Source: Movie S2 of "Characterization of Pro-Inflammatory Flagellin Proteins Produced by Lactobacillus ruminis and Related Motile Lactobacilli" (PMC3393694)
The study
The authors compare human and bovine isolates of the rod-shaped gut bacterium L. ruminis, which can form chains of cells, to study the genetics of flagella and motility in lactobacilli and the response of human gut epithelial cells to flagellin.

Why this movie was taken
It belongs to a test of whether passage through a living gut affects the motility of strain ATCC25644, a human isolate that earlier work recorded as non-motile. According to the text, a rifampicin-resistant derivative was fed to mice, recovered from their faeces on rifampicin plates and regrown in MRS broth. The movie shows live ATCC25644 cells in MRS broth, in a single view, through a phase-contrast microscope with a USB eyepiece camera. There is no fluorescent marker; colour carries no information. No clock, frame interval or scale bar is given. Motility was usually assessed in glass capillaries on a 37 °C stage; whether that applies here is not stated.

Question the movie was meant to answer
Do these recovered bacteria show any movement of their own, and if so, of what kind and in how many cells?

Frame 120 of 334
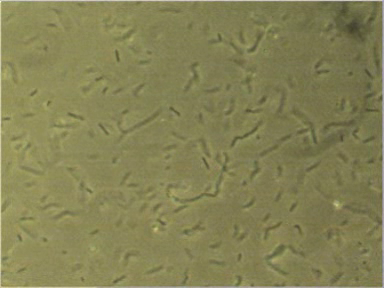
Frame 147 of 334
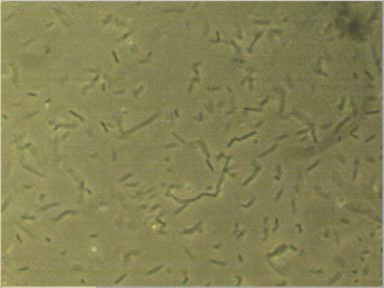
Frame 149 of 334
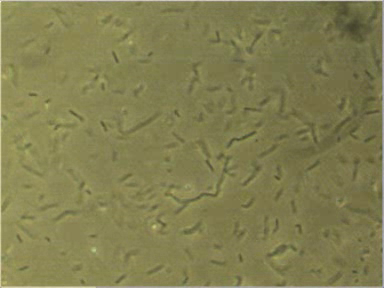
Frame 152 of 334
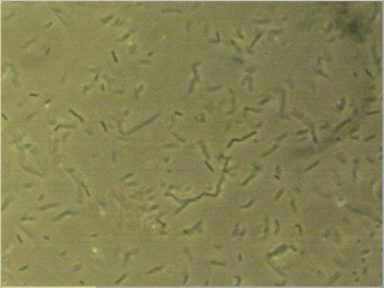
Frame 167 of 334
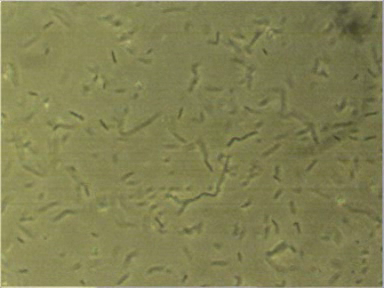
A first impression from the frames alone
A single rod turns about 560° in one sense around a fixed spot. Seen and recorded in the notes: the rod turns smoothly from an end-on view near frame 93 to another near frame 206, with its centre hardly moving and neighbours steady. Established: an unpowered rod's angle should wander in both directions. Inference: a motor in a tethered cell is favoured, but one trace with end-on views, where a rod's two ends cannot be told apart, is weaker than the regular beat of the jointed pair.

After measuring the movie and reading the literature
One bacterium turns steadily in place, then reverses
In a film of a gut bacterium recovered from mice, one rod turns smoothly about one and a half times in a single direction without swimming away and later turns back; only one other of about 95 rods measured does anything like it, and the film cannot show what drives it.

What could not be tested comes first: there is no film of killed, unpassaged or motor-disabled cells, no clock, and no view of flagella on these cells. The motion is measured; its cause is inferred.

Lactobacillus ruminis ATCC25644 carries flagellar genes but is normally bare and immobile. After feeding to mice, some recovered cells were said to tumble without swimming, and this film is the evidence.

The first reader picked one rod said to turn about 560° in one sense. It lies at (176,112), and I looked at every unique frame. Over frames 91-203 it turns 548° with a path of only 562°; 72 of 76 steps are forward, and squared angle grows with the square of time. The rod stays elongated throughout, so the two-ends ambiguity does not affect this count. It had already turned 194° the same way in 29-81, and from about 254 it turns back by 142° and then 117°.

The proposed test separates it from its neighbours. Among about 94 rod positions the median range is 42° and median directness 0.09. In the same frames 20 other tracks average 1.5°. Simulated diffusion sometimes reaches 548°, but never in a one-way fashion. One more rod, short and at (284,20), turned 366°; its directness is 0.99 or 0.86 depending on the tracker, and it later falls back. A rod beside it turned 123° the other way, less steadily. So one case is clear and one probable.

A flagellum on a loosely held cell is the best account. The genes are present, the authors report tumbling in some cells, and a motile mutant of the strain has since been isolated. Cells tethered by flagella turn both ways in another species. Apparent length varies once per turn, as for a tilted cone. Against this, the centre wanders more than 97% of peers, end-tethering is not shown, unpassaged cells yield no flagellin, and I found no blot result for recovered cells. The reversal may be a motor switch, a tilting cone, or a different cell after the end-on view at 239. The motile strain in Movie S1 showed no comparable in-place turner.

The paper already claims tumbling here. What is added is a measurement: in 2 of about 95 rods the motion is sustained one-way turning, beyond Brownian jitter. That is modest, and a timed film with killed and motor-disabled cells would settle the cause.

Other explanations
1. Rotational Brownian motion (about 4%). For: some raw simulated runs reach 548° (1.6% at the largest peer diffusion, 9% at three times that), because passing end-on adds angle; peers may be stuck and underestimate free diffusion. Against: those runs are not one-way. No run out of 4,000 at each of four strengths, up to 30 times the largest peer value, combined 548° with directness 0.9. For rod 2 the margin is smaller: best simulated directness at any net turn was 0.80, against 0.86-0.99 measured, and none reached 366° at 0.9.
2. Flow or shear (Jeffery orbit), about 8%. For: rods 1 and 2 turn in the same sense; a once-per-turn length change also fits an obliquely viewed orbit. Against: 20 other tracks average 1.5°, the rod beside rod 2 turned the other way, and rod 1 reverses. Flow confined to rod 1's depth is not excluded.
3. Contact with, or stirring by, a hidden neighbour (about 8%). For: faint out-of-focus cells pass rod 1 at 171-191; rod 2 sits beside a cluster that also moves. Against: rod 1's turning precedes and outlasts those passages.
4. Tracking or angle-wrap artefact, under 2% for rod 1 (every unique frame viewed); more possible for rod 2, which is short.
5. A different cell swapped in at an end-on view: possible at 86, 207, 239 and 297, so the reversal could belong to another cell if the swap was at 239; not possible within 91-203.

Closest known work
Nearest: PMC3393694 (source, passages read): same film; reports tumbling without runs in some cells, unmeasured. Left as new: measured one-way turning in 2 of about 95 rods, and a later turn-back in one.
PMC12688256 (passages read): spontaneous motile, flagellate mutant of the same strain (~35 kb deletion; regulator FpsR); tumbles more in acid; its authors suggest such mutants may explain the source paper's tumbling cells. Differs: fully motile; no in-place rotation found in the passages read.
PMC4817248 (passages read): P. aeruginosa tethered by flagella turn CCW and CW for about 1.4 and 1.2 s. Same kind of motion with switching; different organism, deliberate tethering, known time base.
PMC4393605 (passages read): flagellum staining of L. ruminis strains including ATCC25644; bovine, porcine and equine strains flagellate; no in-place rotation seen in the passages read.

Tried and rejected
The dark rod beside the long chain (204,160) was first taken for the target; it only swings slowly, and the matching rod was found at (176,112). Unwrapping across end-on frames (about 83-91, 204-212, 239-264, 296-301) is ambiguous, so no whole-film total is claimed. Using net turn alone against diffusion was too weak (1.6-9% of raw simulated runs pass) and was replaced by net turn plus directness. End-tether orbit: not supported. The once-per-turn length change fits a cone but does not separate a motor from an oblique Jeffery orbit. Speed and torque not measurable: no clock or scale. Killed-cell test: no such film. Rods seen only briefly, end-on or out of focus were not screened.

